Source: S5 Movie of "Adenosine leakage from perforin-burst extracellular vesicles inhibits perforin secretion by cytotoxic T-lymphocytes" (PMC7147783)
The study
The authors ask how extracellular vesicles (EVs) from cancer cells interact with perforin, the pore-forming protein that cytotoxic T-lymphocytes secrete, and what the vesicles carry. EVs were collected by ultracentrifugation from the medium of the human breast cancer line MDA-MB-231-luc-D3H2LN, cultured 48 h with or without IFN-γ.

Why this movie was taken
It shows isolated EVs from IFN-γ-treated cells, with no cells present. EVs (14 ng in PBS) were placed on mica for 10 min, washed, and imaged in PBS at about 21°C by high-speed atomic force microscopy. CaCl2 and then perforin were injected into the liquid cell; the movie starts 1522 s after perforin. There is no fluorescent marker: the image is surface topography, with brighter taken to mean higher (the exact height scale of this 2D view is not stated). Single panel, 1000 × 1000 nm, 200 × 200 pixels (5 nm per pixel), 1 frame per second, played at 10×; 144 frames, about 2.4 min. No printed clock or scale bar.

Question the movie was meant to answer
In the presence of perforin, do the vesicles' shape, size or height change over time, and if so how and in which ones?

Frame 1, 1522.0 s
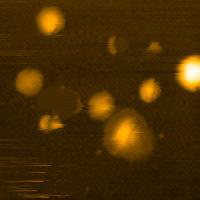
Extracellular vesicles are closed lipid-bilayer sacs that carry proteins and RNA away from the cell. These came from IFN-γ-treated breast cancer cells and now sit on bare mica, with no cell to repair or replenish them. An intact vesicle keeps its dome because a sealed membrane holds its contents in, while adhesion to the mica flattens its base. Perforin is known to bind lipid bilayers through a calcium-dependent C2 domain, then oligomerise into pores roughly 15–20 nm wide. The experiment asks whether vesicles exposed to it leak, sink, spread, swell or resist.

After 25 minutes with perforin, the population is already mixed. Several vesicles remain rounded domes about 100–140 nm across, and the one at the right edge stands tallest, so many have not collapsed. The largest, about 250 nm wide, has a high off-centre ridge on a broad, low skirt, perhaps a partly deflated membrane draped over cargo or a second vesicle resting on a spread one. Between the left-hand vesicles lies a thin, flat patch, probably bilayer opened onto the mica, and a smaller faint disc is flanked by a crescent. Perforin could have opened these, but calcium-strengthened adhesion, tip force or earlier damage could too. No pore rings are resolved at 5 nm per pixel.

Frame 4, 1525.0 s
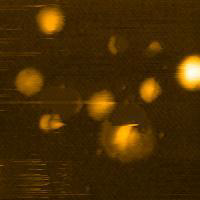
The largest vesicle is starting to fail. By 1525 s its upper third has dropped from a raised dome to a thin, flat sheet within about a second, while the lower part of its ridge and skirt still stands. Loss this fast suggests that the sealed membrane tore, let contents escape and laid its bilayer on the mica, rather than slowly leaking. The sheet is as flat and low as the patch between the left-hand vesicles, which strengthens the idea that the patch is an opened vesicle. The straight edge of the collapsed zone probably arises because the image is built line by line, so the membrane may have given way partway through the scan.

Perforin pores could have weakened this bilayer, but scan disturbances crossed it just before and during the loss, so tip force may have triggered the break. The other domes keep their shape and height, so this is one vesicle's failure rather than a population-wide response.

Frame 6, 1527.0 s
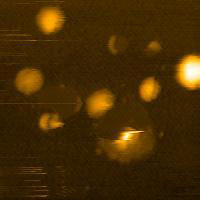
The largest vesicle keeps coming apart, but by stages: its standing part retreats a few tens of nanometres per second while the flat sheet takes over its former footprint. On the side facing the left-hand vesicles, the skirt still stood at 1526 s and is down by 1527 s, whereas the lower rim holds its outline. The remaining ridge has shortened into a compact peak, higher than before, at the collapse front. Probably the tearing membrane, or cargo beneath it, is being gathered and heaped up there, though part of the sharp streak along the scan lines may come from the tip dragging loose material.

The earlier note put the straight edge down to a break partway through one scan; an edge that persists and advances suggests a moving rupture front as well. Its alignment with the scan lines suggests the tip may be peeling the membrane, perhaps after perforin weakened it.

The touching neighbour responds without yet losing its peak height. Its flank toward the torn vesicle is being trimmed to a slant, and the dome has gone from about 120 × 104 nm to about 134 × 86 nm since the start. It has probably lost the support of the adjoining membrane or is being pulled or pushed by the tip. The isolated domes hold their shape and height.

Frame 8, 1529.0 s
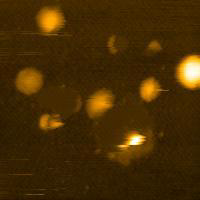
The largest vesicle is still losing its raised membrane, and the loss has speeded up on the side facing the left-hand vesicles. There the front advanced only slightly by 1528 s, but by 1529 s the lower skirt had dropped, leaving a ragged margin and a small isolated speck where the rim stood. The peak has grown broader and brighter and shifted about 45 nm in two seconds, away from the cleared side. Probably the upper membrane is pulling back over a lower bilayer still stuck to the mica, bunching with any cargo into this mound.

This amends the earlier idea of a bilayer laid down on bare mica: the sheet seems to fill the old footprint rather than spread beyond it. The boundary now runs obliquely, so scan-line timing alone cannot explain it, although the tip may still be pushing the mound. Perforin's part remains unproven.

The touching neighbour keeps its height but not its old outline: its flank toward the collapse stays cut to a slant, and its centre lies about 10 nm farther from the torn vesicle than at the start. The isolated domes are unchanged.

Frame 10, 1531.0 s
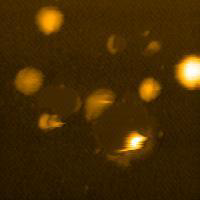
A second vesicle is now losing height: the dome bordering the collapsed one. It was still tall at 1530 s, although its flank toward the collapse had already been slanting since about 1526 s. By 1531 s most of it has sunk to a lower cap, with a narrow ridge along one scan line. Its far margin stays in place and no thin sheet has yet replaced it, so it has probably deflated through a leak rather than torn open at once like its neighbour. Perforin pores could provide that leak, but a tip-made puncture or a pull from the adjoining bilayer could too; the earlier trimming of the contact side favours some link between the two vesicles. The ridge may be membrane or cargo caught by the tip. The isolated domes hold their height in the same scan, so a general change in imaging does not explain the drop.

In the largest vesicle, rupture has slowed. The mound has broadened but stays put, while the low skirt beneath it thins further, consistent with membrane still bunching into it. A speck some 30 nm long lodges at 1530 s beside the small peaked body near the crescent and stays; it may be a fragment shed by the rupture or debris from solution.

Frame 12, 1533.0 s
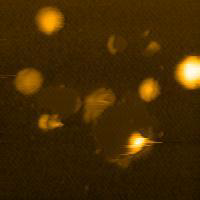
The deflated neighbour is still sinking, but as a low, soft sac and not yet as an open sheet. Its cap drops further in each scan through 1533 s, by roughly another quarter of its remaining height, yet it stays well above the flat sheets, so enough membrane or cargo remains to hold it up. The single ridge faded by 1532 s and gave way to several shallow streaks by 1533 s, more like slack membrane being moved by the tip than a fixed lump of cargo. Its margin has crept out by perhaps 10 nm along its length and toward the thin patch, which may be the emptied sac spreading but is close to the resolution limit. A loss spread over about three seconds fits draining through a hole, whether perforin or the tip made it.

The largest vesicle's remnant mound still stands, but it changes outline every scan and now trails streaks on both sides, so it is probably loosely anchored membrane or cargo. The skirt thins only slightly. The isolated domes keep their height, so they apparently remain sealed.

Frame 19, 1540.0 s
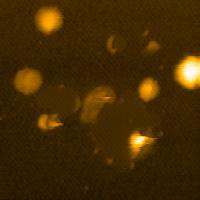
The deflated neighbour is now opening. Its drop levelled off after about 1533 s into a slower sinking, and from about 1538 s its edge facing the collapsed vesicle drew back again. By 1540 s it is a curved band around a notch as low as the flat sheet, with a short ridge at the notch edge. Probably the upper membrane is retracting from a hole on that side and leaving a lower bilayer on the mica, though the tip may be pushing it. The crescent beside the faint disc looks like a smaller version of this shape, so it may be an older vesicle opened the same way.

The largest vesicle has almost finished collapsing. Its last lower skirt thinned and went between 1534 and 1536 s, leaving specks along the old rim and a tail that shortens toward the mound. The mound itself stays in place, so it now seems better anchored than I suggested. The isolated domes remain tall; 25 minutes of shared perforin exposure has not opened them.

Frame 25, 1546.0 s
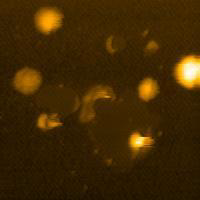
The deflated neighbour keeps opening, now by a slow widening of its hole rather than another sudden break. From about 1542 s the notch cuts deeper into the middle of the curved band, moving back roughly 50 nm by 1546 s, several times slower than the rupture front in the largest vesicle. The band is left as a hook with a thin waist and a rounded lower lobe, while its outer margin barely moves. That pattern fits upper membrane drawing back toward a rim still stuck to the mica, probably driven by the energy cost of an exposed bilayer edge. The notch's rounded outline favours this over simple tip peeling, although the ridge on its upper edge still lies along the scan lines. The hook now resembles the older crescent more closely, supporting a shared end state.

The largest vesicle's remnant loses most of the tail below its mound, leaving a compact, anchored peak. The isolated domes remain tall, even through brief scan disturbances at 1543–1544 s. Perforin's role is still unresolved.

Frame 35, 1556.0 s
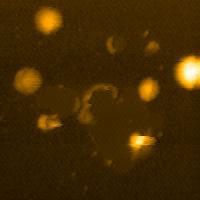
The deflated neighbour has lost most of its remaining upper membrane, leaving a rim that still follows its old outline. The ridge on the inner edge broke up around 1549 s and that edge had jumped back by 1551 s. Thinning then slowed, and by 1556 s the upper arc and waist are roughly 30 nm wide, about half their earlier width, while the lower lobe resists. The outer margin holds, so the rim is probably pinned to the mica where upper and lower bilayers join.

An earlier note had membrane drawing back toward this rim, but the rim grows no taller as it narrows, so simple bunching is unlikely. Lipid probably flows around the edge into the lower bilayer or is shed. Streaks along the waist at 1551 and 1554 s suggest the tip helps fray it. The thin patch carries a similar faint marginal arc, consistent with the same end state. The mound and isolated domes persist, so opening remains selective.

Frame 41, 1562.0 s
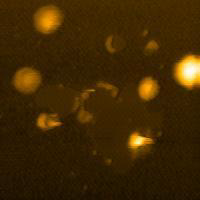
The deflated neighbour's remaining rim is breaking into pieces instead of thinning evenly. Its upper-left part narrowed by 1559 s and parted by 1560 s, leaving a gap of about 50 nm that barely changed in the next second. By 1562 s the waist has also shrunk to a faint thread, so the upper arc, a small left-hand fragment and the lower lobe are nearly separate. The earlier note's firmly pinned rim was too simple: its outer margin is lost at the gap, though the surviving pieces keep to the old outline, so anchorage is probably patchy. The tip probably helps: streaks along the scan lines appear at the waist before it thins, and one crosses the gap at 1562 s.

An isolated dome now changes too. The upper left-hand vesicle, steady until 1558 s, sinks by about a tenth from 1559 s and lengthens by some 10 nm, as its flank away from the peak settles into a lower shoulder. It has probably lost some contents or relaxed onto the mica, leaving a higher part off-centre. Perforin, a slow leak or repeated tip contact could each do this. The small right-hand dome keeps its height in the same scans, so image scaling is not the cause. The mound and the other isolated domes persist.

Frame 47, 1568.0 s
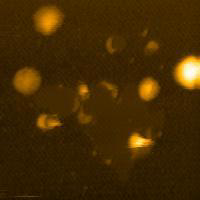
The broken rim of the deflated neighbour now gathers membrane into a compact knob at the cut end beside the gap. The knob appears within one second, by 1563 s, where a scan-line streak crossed the gap at 1562 s. It is about 45 nm wide, stands taller than the rim pieces and stays put through 1568 s, so it is not a passing tip artefact. An earlier note judged bunching unlikely; here at least one loose end has probably curled up or resealed into a small vesicle, perhaps pushed together by the tip. Cargo or a particle caught from solution could look the same.

Elsewhere the rim erodes slowly: the upper arc narrows, and the lower lobe loses its inner corner and becomes a small hook. The largest vesicle's flat sheet, whose lower edge had held still, now pushes out a tongue by about 35 nm, probably lipid spreading over mica.

The upper left-hand dome finishes its step down by about 1565 s, some 13% lower than at 1558 s, and then levels off, so it has partly deflated without opening. The other isolated domes and the mound persist.

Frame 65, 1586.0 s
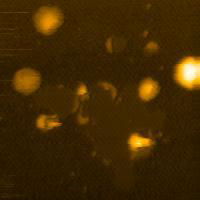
The system has moved into slow clean-up: no further vesicle opens over these 18 s, and most of the change is in membrane that is already open. The deflated neighbour's lower hook thins along its inner side and its upper arc slims slightly, while the knob at the cut end persists, supporting a stable curl or resealed vesicle over passing debris. The older crescent beside the faint disc also loses its curved lower end by 1579 s and shrinks to a sliver, so the crescent shape is probably a slow intermediate rather than the end state I proposed earlier.

The largest vesicle's sheet extends its lower tongue by another 40–45 nm. That supports lipid spreading over the mica, possibly fed by collapsed membrane. Its mound fluctuates without a net loss.

The small right-hand dome keeps its height, and the left-hand dome changes little. The upper left-hand dome has only crept lower since its step near 1560 s and now stands about a sixth below its starting height. It still holds a dome, so any leak is partial or has resealed; whether perforin or slow flattening on the mica is responsible cannot be told here.

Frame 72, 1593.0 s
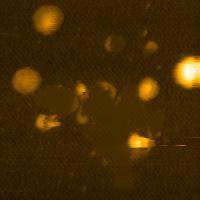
The vesicles and their remnants are close to a standstill: over these 7 s no dome opens, and no remnant changes by more than it flickers between scans. The deflated neighbour's upper arc, lower hook and knob stay in place, and the older crescent stops shrinking. The membrane left in these folds is therefore probably better pinned, or held by proteins, than what was lost earlier. The largest vesicle's lower tongue has not clearly advanced either, so lipid spreading has slowed or paused, perhaps because little loose membrane remains to feed it.

The largest vesicle's mound and the small forked remnant below the thin patch keep firm bodies, while their streaked ends shift from scan to scan. This fits anchored material with loose ends that the tip can move.

The upper left-hand dome is slowly spreading: it is a few nanometres longer than at 1586 s and, by 1592–1593 s, a few per cent lower. Its peak sits off-centre on a broad shoulder, as if a smaller body lay on or inside a slackening sac. The left-hand dome has also lost several per cent of its starting height over the movie, too little per scan to time. Neither has opened, and the small right-hand dome is unchanged.

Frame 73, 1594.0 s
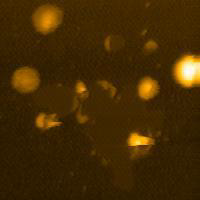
The vesicles and their remnants stay at their standstill: no dome opens in this second, and none loses height or changes outline. Nearly everything in the upper field, including the domes, crescent and rim fragments, shifts the same way by about one pixel. This is stage drift, not vesicles moving or being pulled.

Only the loose ends of anchored material vary. The largest vesicle's mound keeps its body and its tapered end, but its lower edge is now cut more sharply along a scan line. The short streaks beside it at 1593 s are gone, so they were passing contacts between tip and material, not membrane laid down on the mica. The forked remnant's lower prong is drawn out slightly, within its usual flicker.

The deflated neighbour's arc, hook and knob persist, which fits the view that the surviving folds are pinned. One second is too short to show whether slow lipid spreading continues.

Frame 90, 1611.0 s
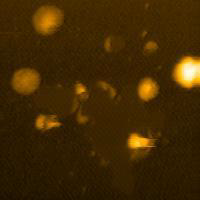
The remnants of the opened vesicles stay close to their standstill for another 17 s, but the system is not frozen. The deflated neighbour's arc and hook hold their places, and its knob is at most slightly trimmed, supporting pinned folds with little lipid left free to leave. The largest vesicle's lower tongue resumes its advance, gaining some 25 nm by about 1605 s before stopping, which is more than the shared drift. Loose lipid was therefore still available after the pause. The mound keeps its body while the sharply cut lower edge recovers and streaks return at its tapered end, so that cut was a passing tip contact, not lost material.

No dome opens, but they do not behave alike. The upper left-hand dome keeps settling and is now about a fifth lower than at the start and 10–15 nm longer, with its peak still off-centre. The left-hand dome is roughly a tenth lower, while the small right-hand one has lost almost nothing. All have shared the same perforin and scanning, so the differences probably lie in membrane, cargo or adhesion. Slow flattening of this kind could be a small leak, but also relaxation onto calcium-treated mica or pressure from the tip, so it does not by itself show perforin at work.

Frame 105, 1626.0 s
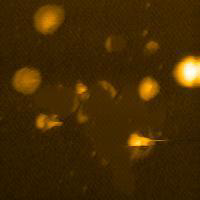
The vesicles and their remnants hold their standstill for another 15 s. No dome opens, sinks or spreads beyond the shared drift of about a pixel, even though a scan disturbance crossed the field at 1614 s. The intact membranes therefore tolerate ordinary tip contact, which suggests that the two early failures involved vesicles already weak for some reason, perforin being one candidate.

Only the largest vesicle's mound varies. Its lower edge is cut off sharply at 1616 s, recovers, and is cut again at 1626 s, when a thin streak also runs about 70 nm beyond its tapered end along a scan line. Because the body stays anchored, this is probably a loose end of membrane or cargo being caught by the tip, not a new tubule growing.

The deflated neighbour's arc, knob and hook persist, the last two slightly dimmer but within scan-to-scan variation. The flat sheets keep their outlines, so lipid spreading remains undetectable.

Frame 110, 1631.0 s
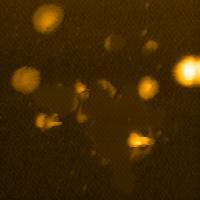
The vesicles and their remnants remain at their standstill, and the isolated domes keep their height and outline apart from a shared shift of about a pixel. The membranes that still stand gain no visible leak, tear or swelling in these 5 s.

Only loose material on the largest vesicle's mound varies. The thin streak beyond its tapered end is gone by 1627 s, leaving nothing on the mica, which supports a brief tip contact over a growing tubule. The tapered end then frays and shortens from scan to scan, and the sharply cut lower edge softens by 1631 s, while the body stays anchored.

In the deflated neighbour, the knob looks slightly smaller and the lower hook is reduced to a lobe with a thin stalk. Both changes are near the scan-to-scan flicker, so they hint at slow lipid loss or tip wear without establishing it. The upper arc holds, consistent with pinned folds.

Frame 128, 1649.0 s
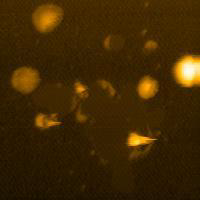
The vesicles and their remnants hold a near standstill for another 18 s, and no dome opens. The isolated domes have nevertheless not all kept their original height over two minutes of scanning with perforin present. The upper left-hand dome, now level again, stands about a quarter lower than at the start, and the left-hand dome roughly an eighth lower, while the small right-hand one is almost unchanged. Small pores or slow leaks could produce such sagging without collapse, but so could gradual spreading on the mica.

The largest vesicle's mound stays anchored while its tapered end frays, blunts and is finally drawn to a sharp point along a scan line, which again fits a loose end caught by the tip. Beneath it, a low curved fold persists from scan to scan, set off by a darker gap. It may be a pinned scrap of the old vesicle margin, though poor tip tracking beside the tall mound could exaggerate the gap.

In the deflated neighbour, the lower lobe and its stalk remain and the knob only changes texture, so the slow lipid loss hinted at earlier is not supported. The flat sheets do not visibly spread.

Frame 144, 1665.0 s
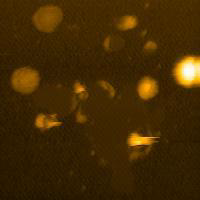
The upper left-hand vesicle loses half of its remaining height within one scan, and a new body appears about 400 nm away, near the older crescent. Both changes begin at the same scan line at 1662 s, so they are almost certainly one event. Through 1661 s the dome carried an off-centre high part on a broad shoulder; by 1663 s only an even, low cap of similar footprint is left. The newcomer is an oval about 110 by 75 nm, and its apparent volume is close to what the dome lost, roughly nine-tenths of it.

That match, and the shared scan line, favour the tip knocking a smaller vesicle or a lump of cargo off or out of the dome and dragging it along the line, leaving the faint debris now between them. A vesicle landing from solution just as the dome deflated is possible but would be a coincidence. The volume comparison is only rough, because the tip broadens small objects.

The remaining cap stands well above the flat sheets, much like the neighbour just after it deflated, so this vesicle has collapsed partway without opening into a sheet by the end. Its earlier sagging may mean its membrane was already slack, and perforin could have helped, but nothing here shows it. The other domes and remnants hold.

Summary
Extracellular vesicles are sealed bilayer sacs whose enclosed contents and cargo hold up a dome against adhesion to mica. At 1522 s, after 25 minutes with perforin, domes already sat beside flat bilayer patches. The largest vesicle, which had stood through at least 47 s of earlier scanning in the study's preceding movie of this field, tore open from 1525 s and left a thin sheet and an anchored mound of membrane or cargo; its last lower skirt was gone by 1536 s. The touching neighbour was trimmed on its contact side from about 1525–1526 s, sank between 1531 and 1533 s, and opened from about 1538 s. Its upper membrane retreated toward a patchily pinned rim, which broke at 1560 s, and a knob formed at a cut end by 1563 s. The sheet's tongue lengthened by about 115 nm between roughly 1562 and 1605 s, probably lipid spreading, and then stopped. The upper left-hand dome stepped down at 1559–1565 s, sagged slowly, and at 1662 s lost half its remaining height as an oval body appeared near the older crescent.

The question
Yes, shape and height change, but unequally. The largest vesicle collapses by rupture (1525–1536 s); its neighbour deflates and then opens (1531–1562 s); the upper left-hand dome is about a quarter lower and 10–15 nm longer before its sudden drop at 1662 s, the moment the authors' 3D version gives as a burst. The left-hand dome loses about a sixth of its height, and the small right-hand dome only a few per cent. The tallest vesicle is cut off by the field edge and too bright to judge. The study's movie with calcium but no perforin shows three vesicles from untreated cells flattening and widening over five minutes, by about 10–30% in height, without bursting. Slow sagging therefore does not need perforin, whereas abrupt collapse appears only in the movies with perforin that I compared. That supports a role for perforin, but the control is small, uses a different vesicle type, and cannot exclude tip force; pores are unresolved here.

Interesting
1. The two vesicles that failed first touched each other, and the second changed shape as soon as the first tore and sank within about six seconds. Rupture may pass between joined membranes, or the tip may have disturbed both. I am moderately sure they are linked, but in another movie of the study a vesicle opened between two close neighbours that stayed domed, so contact is not enough. Scoring touching and isolated pairs, with and without perforin and at different tip forces, would test this.

2. The neighbour's sequence, a quick drop to a low cap, a pause of several seconds, then a hole that leaves a hook and a flat sheet, recurs in that other movie of IFN-γ vesicles with perforin. Upper membrane probably drains into a lower bilayer, with proteins or cargo pinning what remains. I am fairly sure of the sequence but not of the pinning. Height profiles should give one bilayer for the sheet; protease treatment or protein-free liposomes would test the pinning.

3. At 1662 s the volume the upper left-hand dome lost roughly equals that of the oval body, and both changed at one scan line. It was probably a smaller vesicle or cargo moved by the tip. I am confident of the timing and fairly confident of the transfer, but not of whether perforin loosened it. Repeating at lower tip force, with and without perforin, would help.

